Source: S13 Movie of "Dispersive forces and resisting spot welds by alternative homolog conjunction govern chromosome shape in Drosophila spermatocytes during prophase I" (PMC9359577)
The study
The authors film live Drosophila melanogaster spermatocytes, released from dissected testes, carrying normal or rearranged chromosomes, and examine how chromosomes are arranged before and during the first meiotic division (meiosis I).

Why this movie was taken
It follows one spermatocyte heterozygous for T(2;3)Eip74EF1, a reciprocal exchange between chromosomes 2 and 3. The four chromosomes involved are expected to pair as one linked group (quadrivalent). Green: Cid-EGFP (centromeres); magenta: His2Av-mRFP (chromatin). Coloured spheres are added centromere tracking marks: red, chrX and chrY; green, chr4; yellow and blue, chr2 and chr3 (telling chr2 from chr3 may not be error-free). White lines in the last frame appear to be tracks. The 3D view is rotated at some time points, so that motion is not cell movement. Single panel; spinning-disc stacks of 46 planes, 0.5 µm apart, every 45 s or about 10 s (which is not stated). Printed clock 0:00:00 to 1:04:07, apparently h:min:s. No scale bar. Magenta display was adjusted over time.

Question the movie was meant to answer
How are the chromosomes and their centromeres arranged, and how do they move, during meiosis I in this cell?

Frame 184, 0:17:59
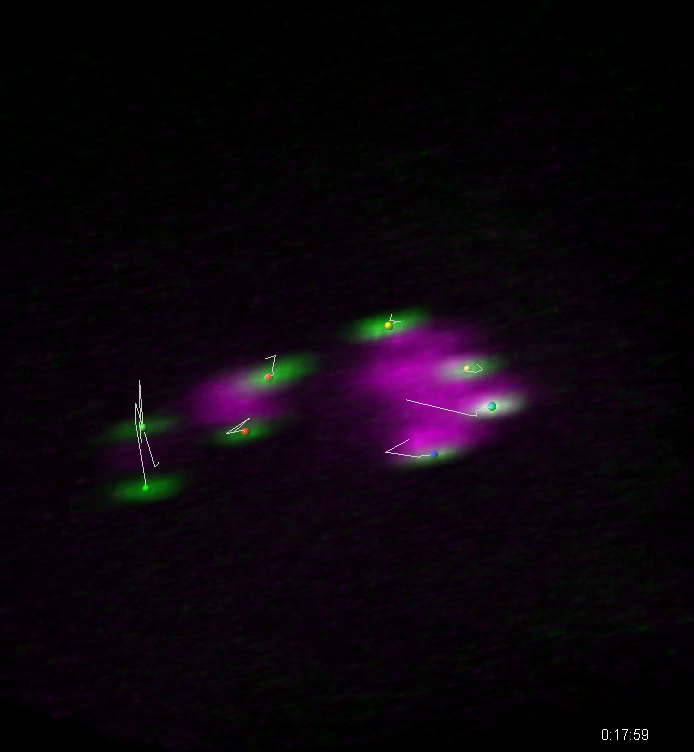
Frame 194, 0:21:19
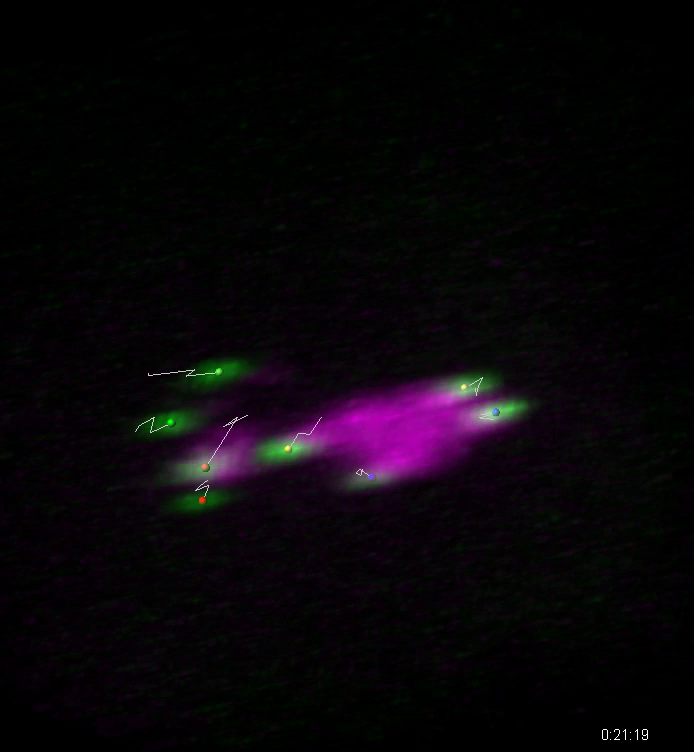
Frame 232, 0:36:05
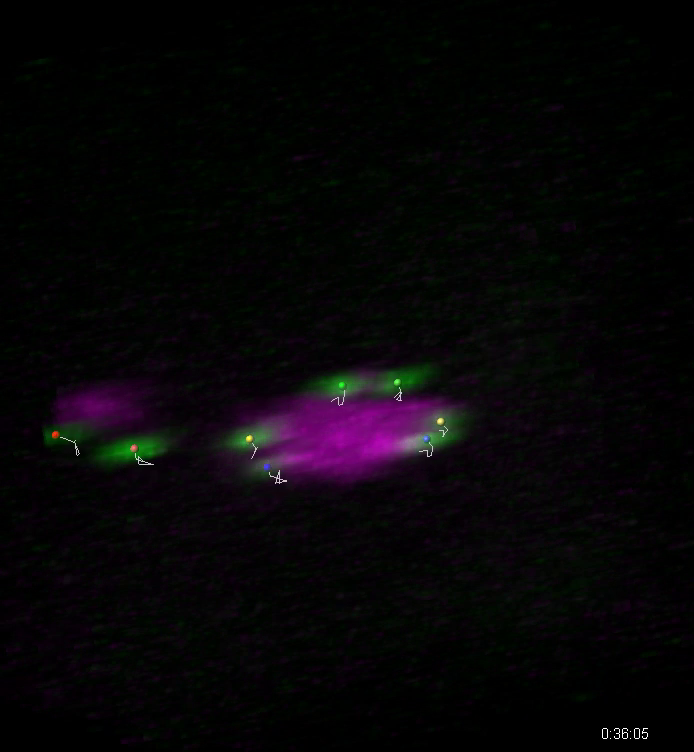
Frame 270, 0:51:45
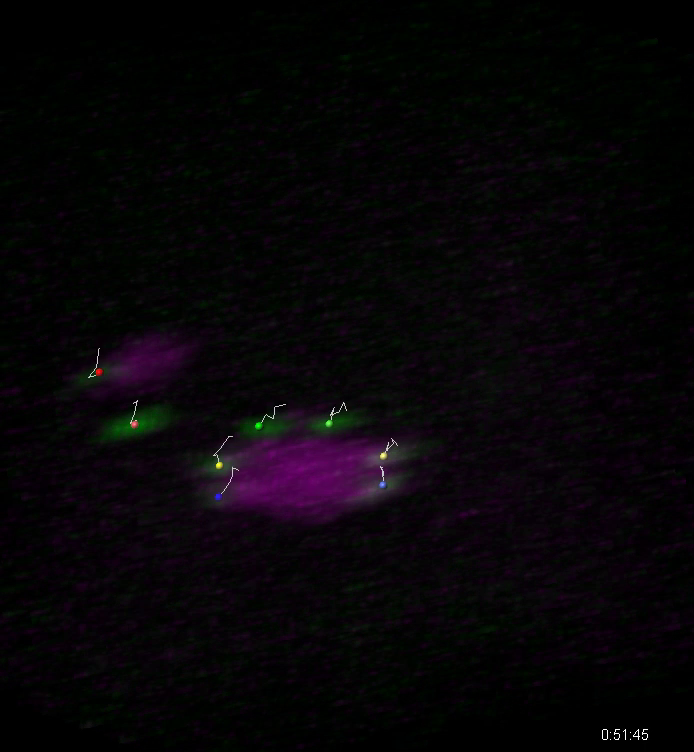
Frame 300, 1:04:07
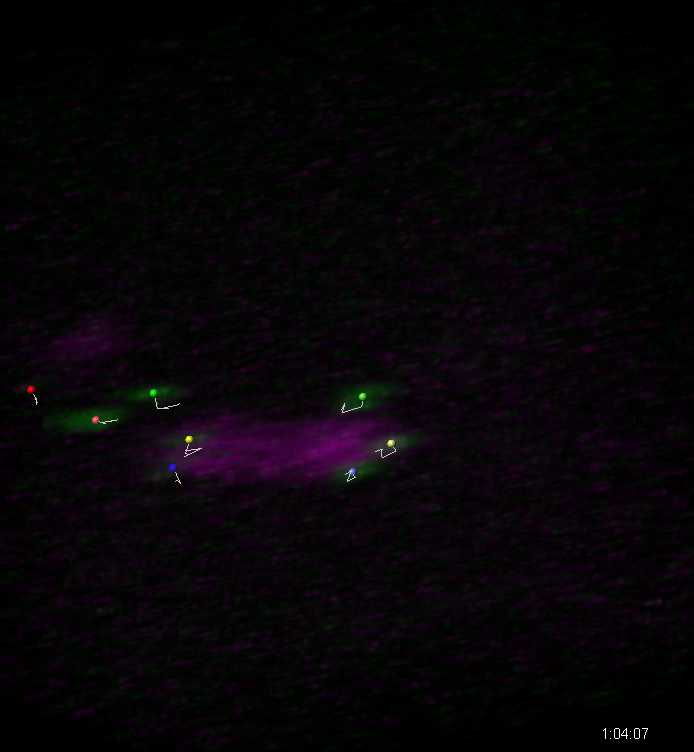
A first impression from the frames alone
Anaphase I starts with X-Y unaligned and both sex centromeres on the same side. Seen: X-Y withdraws by about 25 min, never joins the other chromosomes, and at 1:04:07 both its centromeres remain beyond one end of the quadrivalent with almost unchanged spacing, while chr4 has parted widely. Established knowledge: unattached or tension-free kinetochores can delay anaphase, and male fly checkpoint control is leaky. Inference: both X and Y may enter one daughter. A rearrangement confined to chr2 and chr3 could thus disturb sex-chromosome segregation indirectly, for example by crowding the spindle, or X-Y loss may be incidental or imaging-related. The signal is clipped at the volume edge.

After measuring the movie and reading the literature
X-Y pair left behind at one spindle end
In one fly sperm-precursor cell carrying a chromosome 2–3 exchange, the paired X and Y stay beyond one end of the large linked chromosome mass while the other chromosomes begin to separate, and the source paper itself shows, labels and explains this.

What could not be tested comes first. No movie here labels spindle fibres or poles, gives a rate of X-Y failure, or follows this cell past the start of anaphase. The cause and the final fate of X and Y are therefore inferred.

In male fly meiosis the X-Y pair should sit across the spindle, one centromere facing each pole. In this one cell it does not. In 94 of 94 measurable frames from about 25 min to the end, both sex centromeres lie outside the near end of the linked chr2-chr3 mass, never closer than 50.5 px. At anaphase onset chr4 spacing goes from 75 to 209 px and the quadrivalent from 143 to 191 px; X-Y goes from 57 to 71 px, within its scatter. The first reader is right, with corrections: X-Y spacing had roughly doubled at around 29 min, the inner centromere drifted nearer before anaphase, and in the last frame the outer centromere rests on the authors' mark because its signal is almost gone at the volume edge.

Comparison cuts both ways. None of 4 other movies shows X-Y left out at anaphase. In the two with marked X and Y, they go to opposite sides. In one of these, S8, both sex centromeres first sat beyond the quadrivalent until about 44 min, then one moved along its side and was past the end by about 52 min. That makes obstruction plausible. But a second cell of this same translocation, in Fig 4A, has X and Y on opposite sides, so a quadrivalent alone is not sufficient. S3 and S18 lack X-Y centromere marks.

The best explanation is failed bi-orientation (0.92 for this cell), with shielding by the large mass the leading but untested cause (0.5). Chance error is the main rival (0.35). It is weakened by fast orientation in normal cells, 1 of 88 failures even in mad2 mutants, and by 28 chr3-cut cells whose defects were assigned to chr3 rather than X-Y.

The source paper already reports all of this. S1 Fig shows the same cell with both sex centromeres arrowed on one side of the equator, and its legend says that they fail to attach to the distant pole. The Results propose shielding and say that such cases were seen. A related effect is reported from human translocation sperm. What remains is a rate, an outcome and a causal test, none of which this movie can supply. Interest is low.

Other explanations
1) Chance malorientation unrelated to the quadrivalent: 0.35. For: X-Y oriented in 3 of 3 other translocation cells viewed with marked X/Y (S8, S9, Fig 4A Eip74EF1), so failure may be rare. Against: normal cells bi-orient the last bivalent within about ten minutes and even mad2 mutants failed in 1 of 88 bivalents; in 28 cells filmed after chr3 cutting, abnormalities were attributed to chr3 'in contrast to' X-Y, chr2 and chr4. 2) Imaging damage, flattening or drift: 0.1. For: X-Y nears the volume edge and signal fades. Against: chr4 and the quadrivalent enter anaphase normally. 3) X and Y part later to opposite poles: about 0.2 as an outcome, not excluded; published X-Y can part with a slight delay, but from an aligned start. 4) Mis-marked centromeres or projection effect: below 0.05; X-Y chromatin and the authors' differently angled still agree.

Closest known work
PMC9359577 (source; opened in passages plus figures): nearest; same cell, finding and proposed cause. Nothing substantial is left as new; only rate, final outcome and a causal test are missing. PMC5957430 (opened in part): normal spermatocytes bi-orient fast; mad2 mutants enter anaphase about 10 min earlier, 1/88 bivalents failing; no translocation. PMC6538143 (opened in part): X-Y missegregation after faulty conjunction, a different cause. PMC2796650 (opened in part): XY disomy 0.78% versus 0.25% in sperm of one man with Robertsonian translocations; similar idea, different organism and no live view. PMC9551382 and PMC7928295: search results only, not opened.

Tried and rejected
Rejected: mis-marking and a projection-only effect; X-Y parting along with the other chromosomes. My earlier statement that in S8 both centromeres stayed beyond the end until about 51 min was too long; measurement gives about 44 min. Uninformative: locating the volume edge by threshold, because noise fills the frame; the edge is judged by eye. Checkpoint delay untested: anaphase onset is about 57 min after envelope breakdown in S1 Fig, longer than the still times of 39-46 min in Figs 4 and 5, but no matched control interval was obtained.

